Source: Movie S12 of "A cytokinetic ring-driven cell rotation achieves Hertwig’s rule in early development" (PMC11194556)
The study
The authors ask how dividing cells in early C. elegans and mouse embryos orient their division axis relative to the long axis of the cell, combining imaging, perturbations and physical theory.

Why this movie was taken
It belongs to the mouse part, where zygotes (CD-1 outbred background, no fluorescent marker) are drawn into glass capillaries that leave them uncompressed, slightly compressed or strongly compressed. This one is slightly compressed (capillary inner diameter 80-90 µm for this group). Differential interference contrast (DIC), focused on the central plane, 37 °C. Left: DIC image. Right: the same image, faded, with arrows showing the cytoplasmic flow field measured by particle image velocimetry. Filled circles are spindle poles: marked by hand in the first time point, at anaphase onset, then moved according to the local flow, so later positions are inferred. Printed clock (hh:mm) runs 00:00 to 01:19 over 80 frames, about 1 min apart. Scale bar 20 µm.

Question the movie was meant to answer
How is the division axis oriented relative to the long axis of the compressed zygote during division, and does that orientation change or stay the same?

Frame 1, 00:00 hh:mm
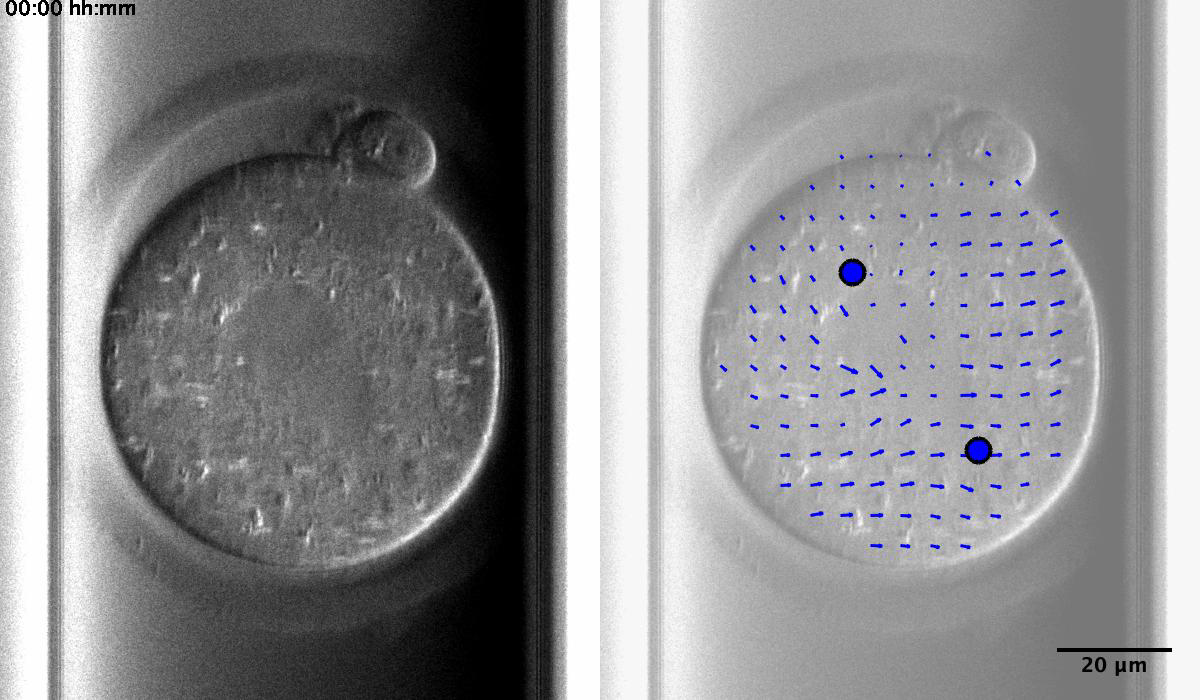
The system is a one-cell mouse embryo at its first mitosis. The zygote sits inside its zona pellucida, the glycoprotein shell that the capillary walls now press from two sides, and a polar body from meiosis lies against its surface. Mouse zygotes lack centrioles, so microtubules build a barrel-shaped spindle around many small organizing centres, with few astral microtubules reaching the distant cortex. In anaphase the spindle separates the chromosomes, and an actomyosin ring then normally cuts between the two sets. The experiment asks whether mild squeezing, which gives the cell a long axis along the capillary, sets or reorients the division axis.

The zygote is at anaphase onset, as marked by the authors. No pronuclei remain, and a smooth central zone has excluded the granules and organelles, probably because the spindle fills it; DIC does not resolve chromosomes here. The cell is about 70 µm across and only barely elongated, so any shape cue is weak. The hand-marked poles lie nearly 40 µm apart, tilted about 35° from the capillary axis. No furrow has formed. Cytoplasmic motion runs mostly toward one wall, which could be slight drift of the whole cell rather than internal flow.

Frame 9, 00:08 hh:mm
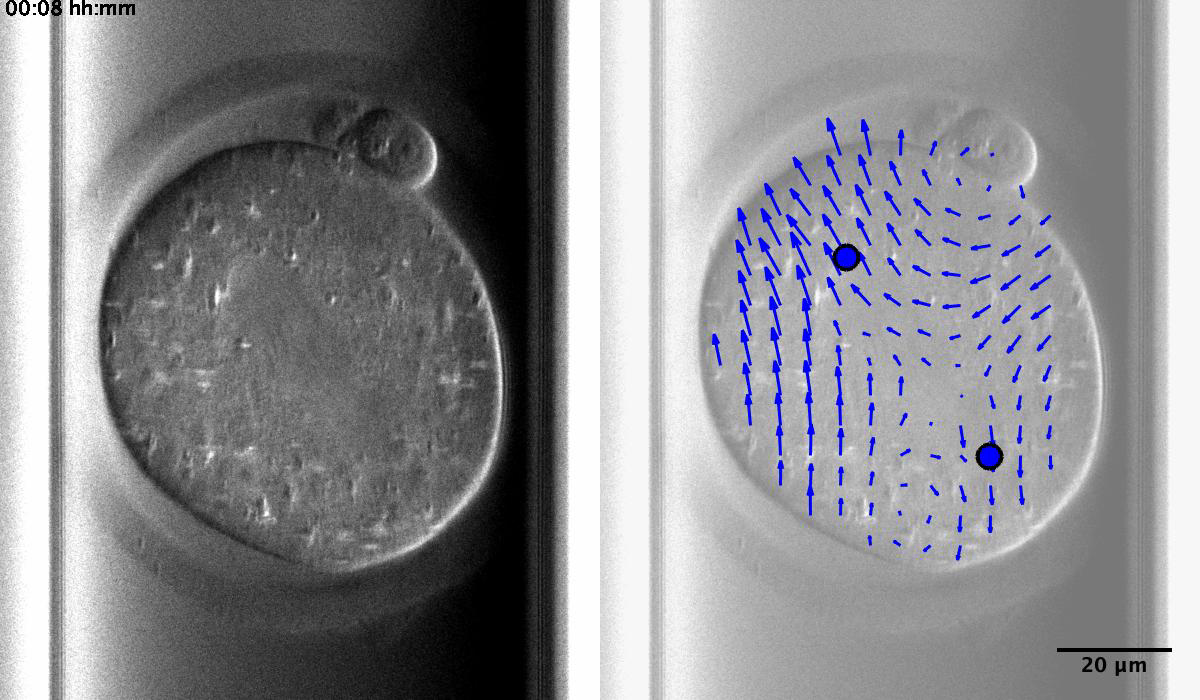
The zygote is elongating along its spindle, a sign that anaphase is proceeding and the equatorial cortex has probably begun to contract. For the first three minutes, motion is weak and changes direction, which fits the earlier suggestion of drift. From about four minutes the cytoplasm separates into opposing streams toward the two poles, strongest in the half next to the upper pole, while cytoplasm moves inward from the flank beside the polar body. By eight minutes the cell has flattened on that flank and on the opposite one, both roughly at the spindle's equator, but no furrow has cut in.

The smooth spindle zone has narrowed and lengthened along the same oblique line. The inferred poles have moved apart from about 38 to 43 µm, yet their tilt remains near 35° from the capillary. The new long axis therefore follows the spindle, so the division machinery is reshaping the cell and the mild squeeze has not visibly turned the spindle.

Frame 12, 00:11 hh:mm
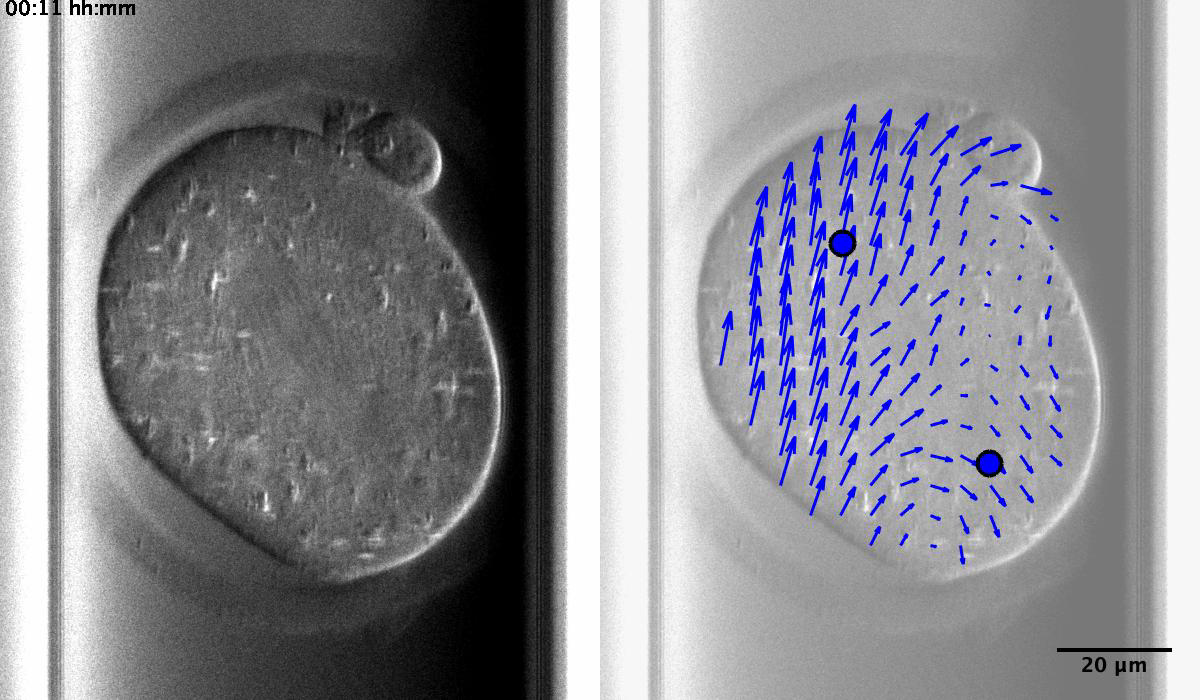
The zygote is moving from general elongation into early furrowing, as its equatorial cortex probably contracts on both sides. The flank opposite the polar body changes from gently rounded to almost straight, and the flank beside the polar body stays flat. Cytoplasm keeps parting toward the two poles, but the streams now run faster and in opposite directions along the two sides, so the cytoplasm also begins to circulate, at nearly 1° per minute by eleven minutes. Inflow seems to switch from the polar-body flank to the opposite one at eleven minutes. The whole cell shifts sideways by about 0.2 µm in that minute, so the switch is better read as drift than as uneven contraction. Neither side has a sharp furrow yet.

Faint streaks along the smooth zone could be midzone microtubules, but DIC cannot confirm this. The inferred poles separate from about 43 to 46 µm. Their tilt drops only from about 36° to 34°, a first hint of a turn. Probably stretching along the oblique spindle partly offsets the circulation, so the axis still holds oblique to the capillary.

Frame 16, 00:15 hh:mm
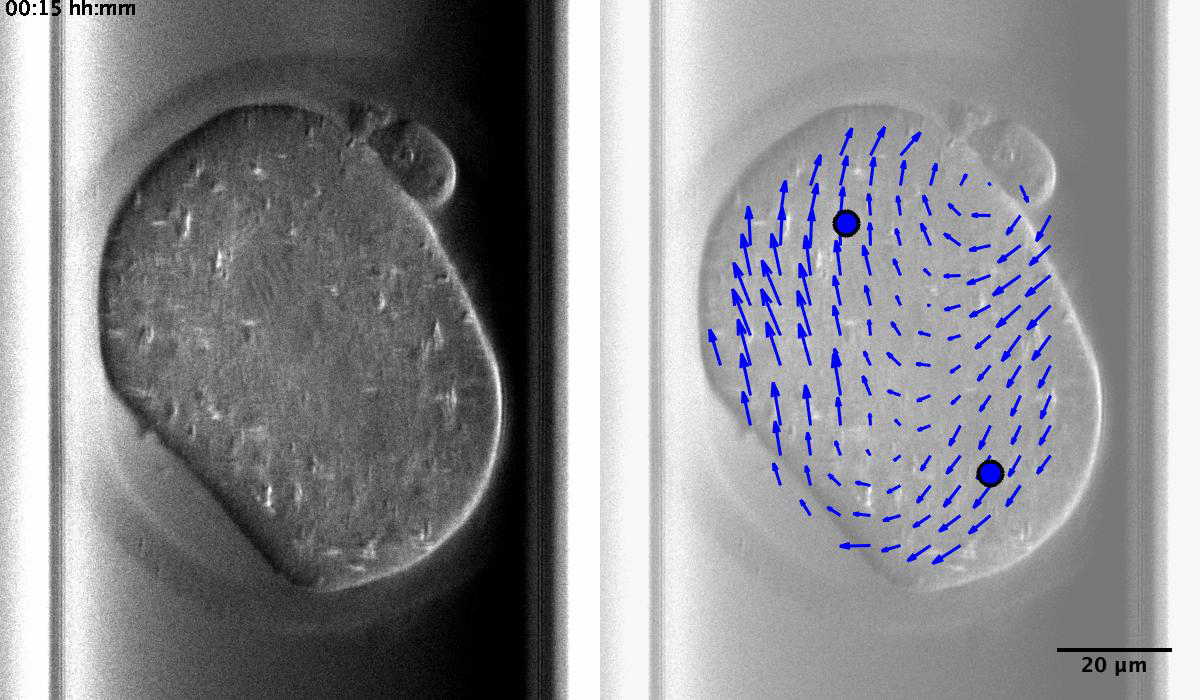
The dividing zygote is lengthening along the capillary and has begun to turn its division axis slightly that way. Its extent along the capillary grows from about 79 to 85 µm, while its width stays near 70 µm. The zona, backed by the walls, probably resists widening and leaves room only at the ends. In every interval cytoplasm moves in opposite directions on the cell's two sides, carrying the inferred poles from about 46 to 50 µm apart and reducing their tilt from roughly 34° to 30°. This small, steady change looks like the start of rotation, although the poles are inferred from that flow. Sideways flow reverses between minutes, which fits drift of the whole cell.

The flank opposite the polar body becomes a straight face with sharper corners and a little ruffled membrane, consistent with broad equatorial contraction; no deep furrow has cut in. Sharper streaks parallel to the spindle, inside the upper pole, are probably microtubule bundles.

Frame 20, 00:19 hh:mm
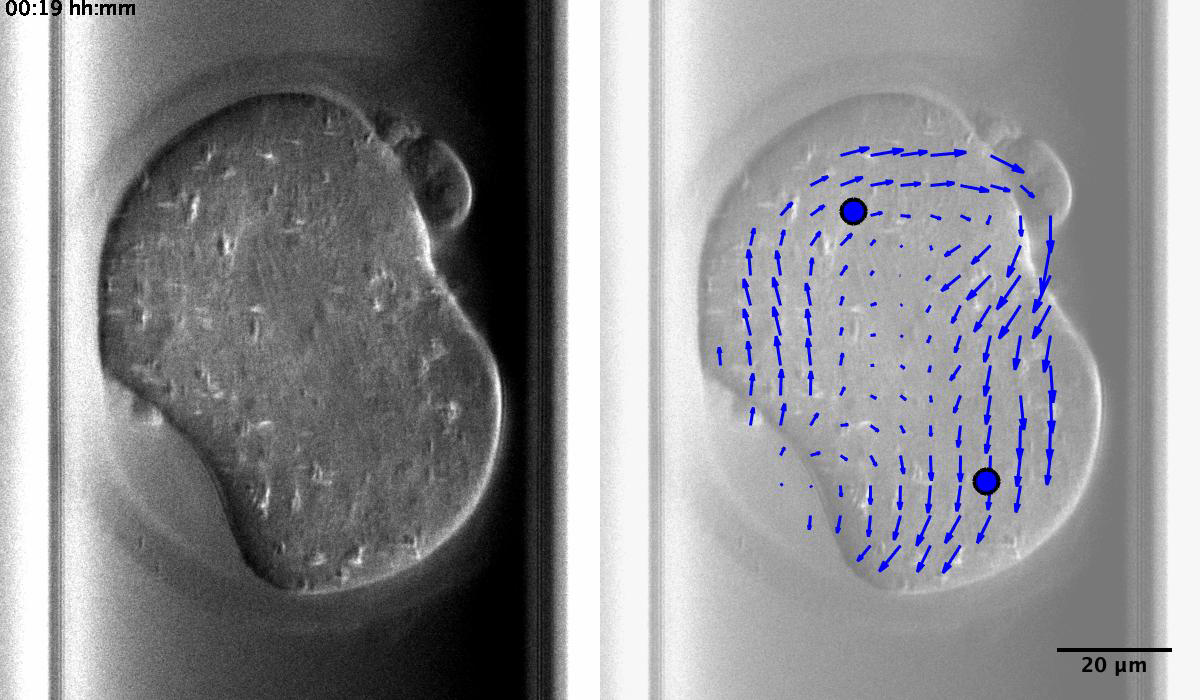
The zygote has begun cytokinesis in earnest, because its equatorial cortex now indents from both flanks. The flank opposite the polar body goes first, changing from straight to concave by about 16 to 17 minutes and then deepening. The polar-body flank dips around 17 minutes and forms a sharper notch just beside the polar body by 19. Both indentations lie roughly across the spindle axis, as expected if an actomyosin ring forms between the separating chromosomes.

The cytoplasm circulates along the capillary in opposite directions on the two sides, while sideways drift still comes and goes. The inferred poles separate from about 50 to 53 µm, and their tilt falls from 30° to 26°, so the turn continues at about 1° per minute. The polar body moves along the surface in the same sense, which supports rotation independently of the tracked poles, although furrow contraction could also pull it. Probably the constricting ring forces the two lobes against the confined zona, and they slip toward the free space at the ends.

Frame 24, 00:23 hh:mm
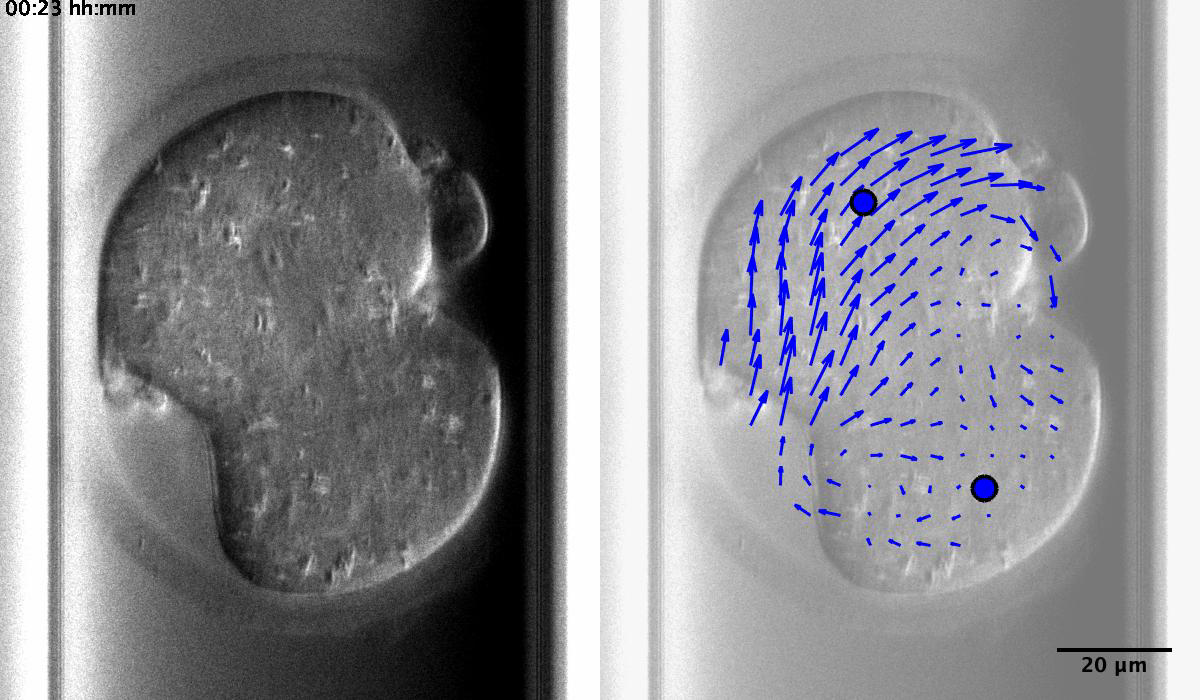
The zygote is driving its cleavage furrow inward while its division axis keeps turning toward the capillary. The notch beside the polar body deepens, and on the opposite flank the broad concavity sharpens into an angle as the lower lobe rounds. The distance between the furrow tips falls from about 51 to 42 µm, consistent with a closing actomyosin ring. Small membrane bulges enlarge at the shoulder of the upper lobe, probably because the surface beside the furrow is slack or blebbing under pressure.

The inferred poles separate only from about 53 to 54 µm, yet their tilt falls from 26° to 23°. The embryo's length along the capillary stays near 88 µm, so turning now outlasts most of the elongation. Opposing streams on the two sides are clear at 21 and 22 minutes, but at 20 and 23 the upper lobe moves far more than the lower, probably drift added to rotation. The polar body shifts several micrometres in the same sense, and the furrow stays roughly across the pole axis, so spindle and furrow seem to turn together.

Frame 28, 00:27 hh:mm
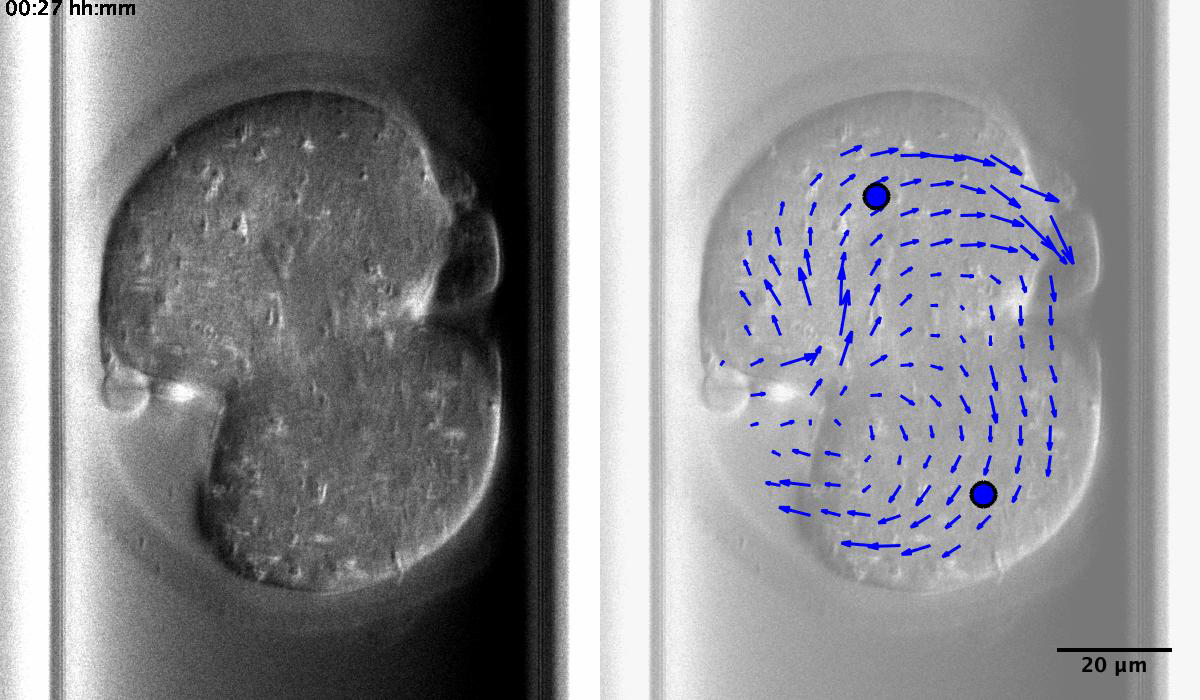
The embryo keeps closing its furrow while the whole dividing cell rotates inside the zona. The gap between furrow tips shrinks from about 42 to 37 µm. The line joining the tips swings about 3-4° toward perpendicular to the capillary, matching the inferred poles, whose tilt drops from 23° to about 20°. Because the furrow is read directly from the cell outline, it supports a real turn. The poles separate only about 1 µm more and embryo length barely changes, so little further elongation accompanies this rotation.

The cytoplasm circulates around both lobes most clearly at 25 and 27 minutes; drift probably distorts the pattern in between. The lower lobe bulges into the space opposite the polar body. The polar body slides about 7 µm further toward the notch, more than the axis turn alone would carry it, so surface flow toward the furrow probably adds to the rotation. Probably constriction makes the lobes round up and slip along the zona.

The bulges at the upper shoulder resolve into a rounded bleb by 25 minutes. A streak beside the smooth zone probably marks remnant spindle microtubules.

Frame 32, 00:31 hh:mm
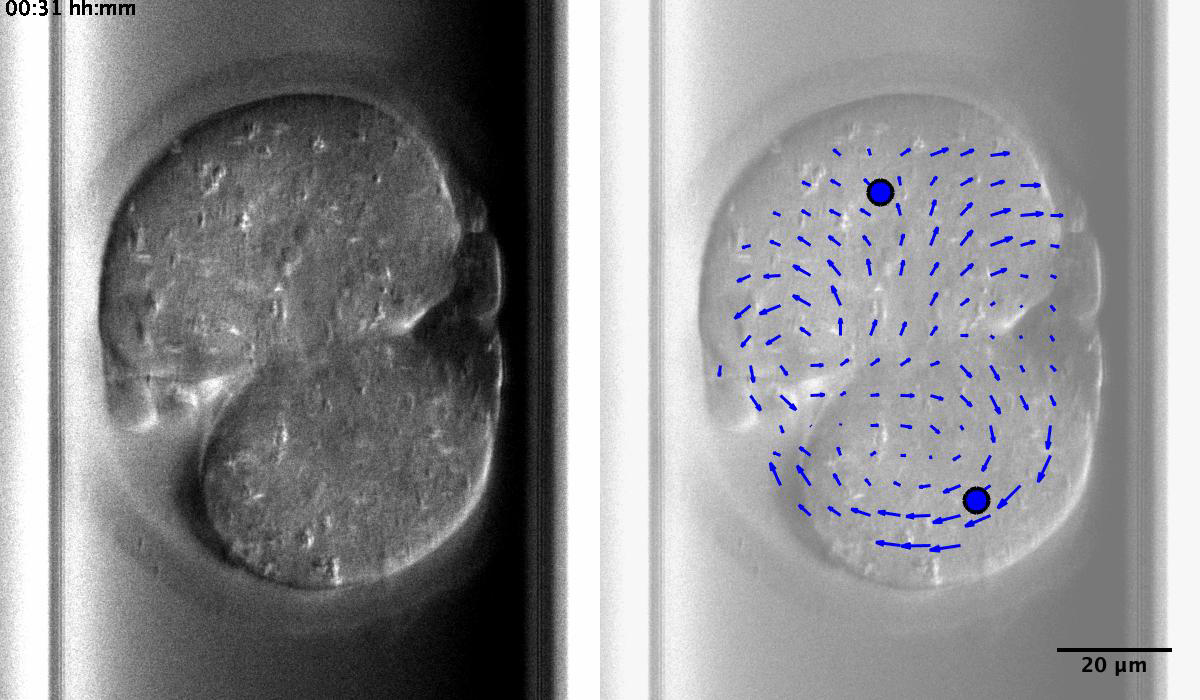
The embryo is now closing its furrow more than twice as fast, while its turn toward the capillary axis continues more slowly. The gap between furrow tips falls from about 37 to 25 µm, up from roughly 1 to about 3 µm per minute. The flank of the lower lobe beside the furrow changes from straight to convex by 29 minutes, so a daughter-like sphere is emerging, as expected when an actomyosin ring narrows and cortical tension rounds each side.

The flow now differs between the lobes. Through 29 minutes the upper lobe still sweeps toward the polar-body side, but by 31 its cytoplasm fans from the centre toward both flanks, probably displaced by the narrowing neck. The lower lobe keeps circulating. The inferred tilt drops from about 20° to 17°, and the line between the furrow tips turns the same way by several degrees. The polar body slides only about 3 µm further. Embryo length stays near 88 µm.

In the upper lobe, just inside the inferred pole where segregated chromosomes should lie, small round spots about 2-3 µm wide become visible by 31 minutes, perhaps the first sign of nuclear reassembly. The bleb at the upper shoulder becomes an irregular cluster of bulges.

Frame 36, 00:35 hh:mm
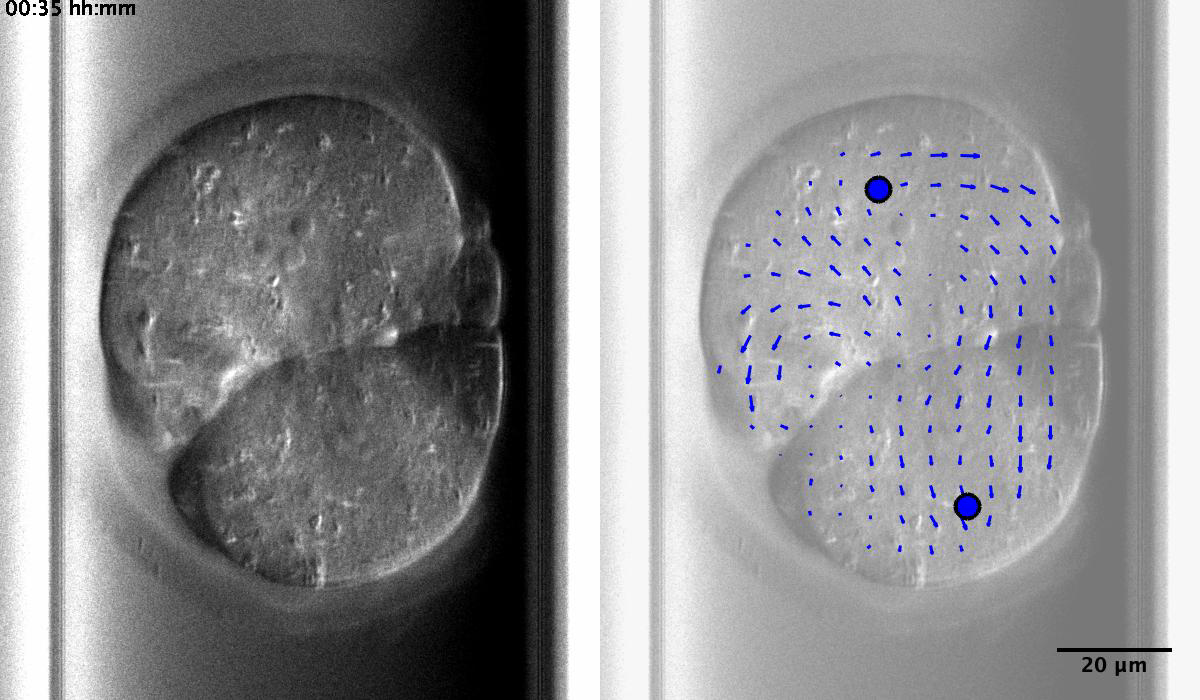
The embryo has brought its cleavage furrow to an almost complete partition, and the two daughters now press together along it. The open neck narrows rapidly until about 33 minutes, when a fine boundary spans the centre; it then sharpens while the clefts at both flanks narrow. Ring constriction probably finishes most of this ingression, after which cells confined by the zona flatten against each other. DIC cannot show whether a thin cytoplasmic bridge remains.

The upper daughter now holds three smooth round bodies, roughly 2 to 4 µm wide, clustered just inside the inferred pole. Their place and timing fit nuclei starting to reassemble around telophase chromosomes, though DIC does not identify them.

On the flank opposite the polar body, the bulges flatten against the lower daughter from 33 minutes on. They were probably slack surface that the widening contact takes up. That daughter also gains a smooth, granule-free margin there, perhaps a clear bleb or an out-of-focus part of the cell.

The turn is slowing: the inferred tilt falls only from about 17° to 16°, and the polar body barely moves. The new boundary lies roughly perpendicular to that still oblique axis. Cytoplasm circulates around both daughters until about 33 minutes, then the pattern weakens and becomes less orderly.

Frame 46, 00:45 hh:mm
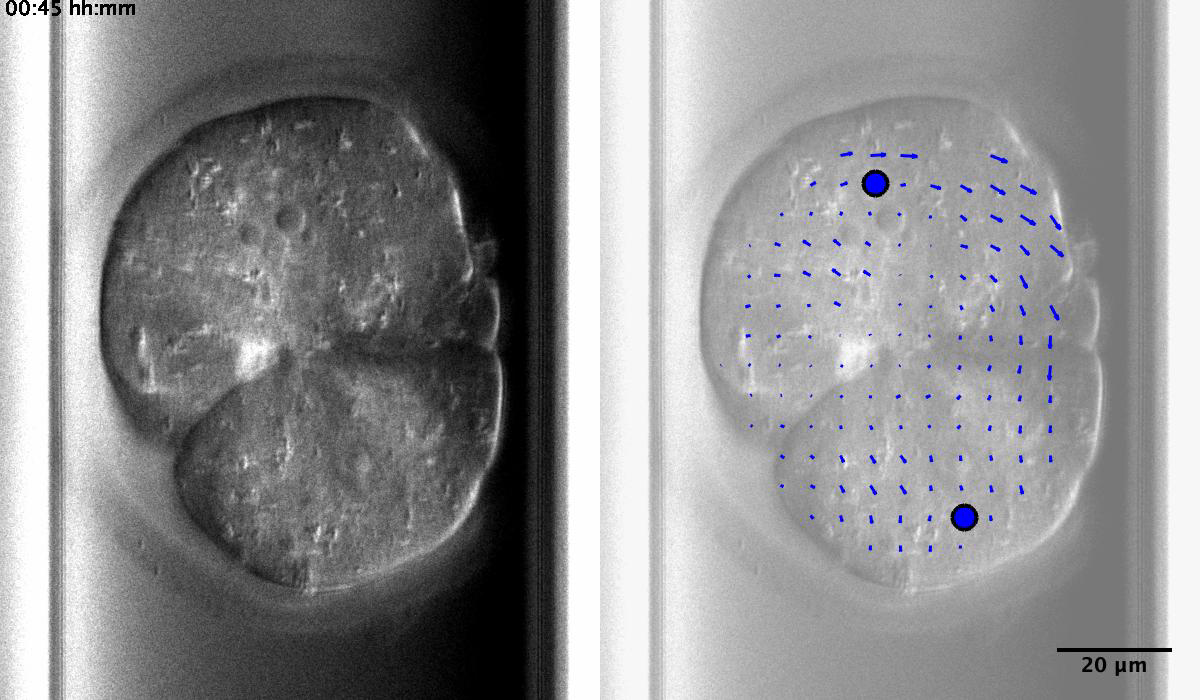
The embryo has finished most of its division and is settling as two daughters, with only a little turning left. The inferred poles separate from about 57 to 60 µm, but their tilt changes by only about 1°, to 15°. The polar body still slides about 4-5 µm in the earlier sense, so the cell surface probably moves more than the tracked poles. Flow is weak in the lower daughter, while the upper one still sweeps toward the polar body in some intervals; brief sideways pulses at 37, 39 and 41 minutes look like drift.

The upper daughter rounds away from its sister opposite the polar body, drawing its granular cytoplasm from the cleft and leaving a smooth margin. Elsewhere the boundary blurs, probably because it tilts out of focus; furrow regression seems unlikely, since the clefts persist.

Near the upper inferred pole, the largest round body grows from roughly 4 to 5 µm and its neighbour to nearly 4 µm. The third fades, probably by leaving the focal plane, while a smaller one appears beside the largest from about 42 minutes. A faint body also emerges in the lower daughter, inside a darker area with few granules. Bodies growing near both poles suggest nuclear reassembly, although vacuoles can look similar.

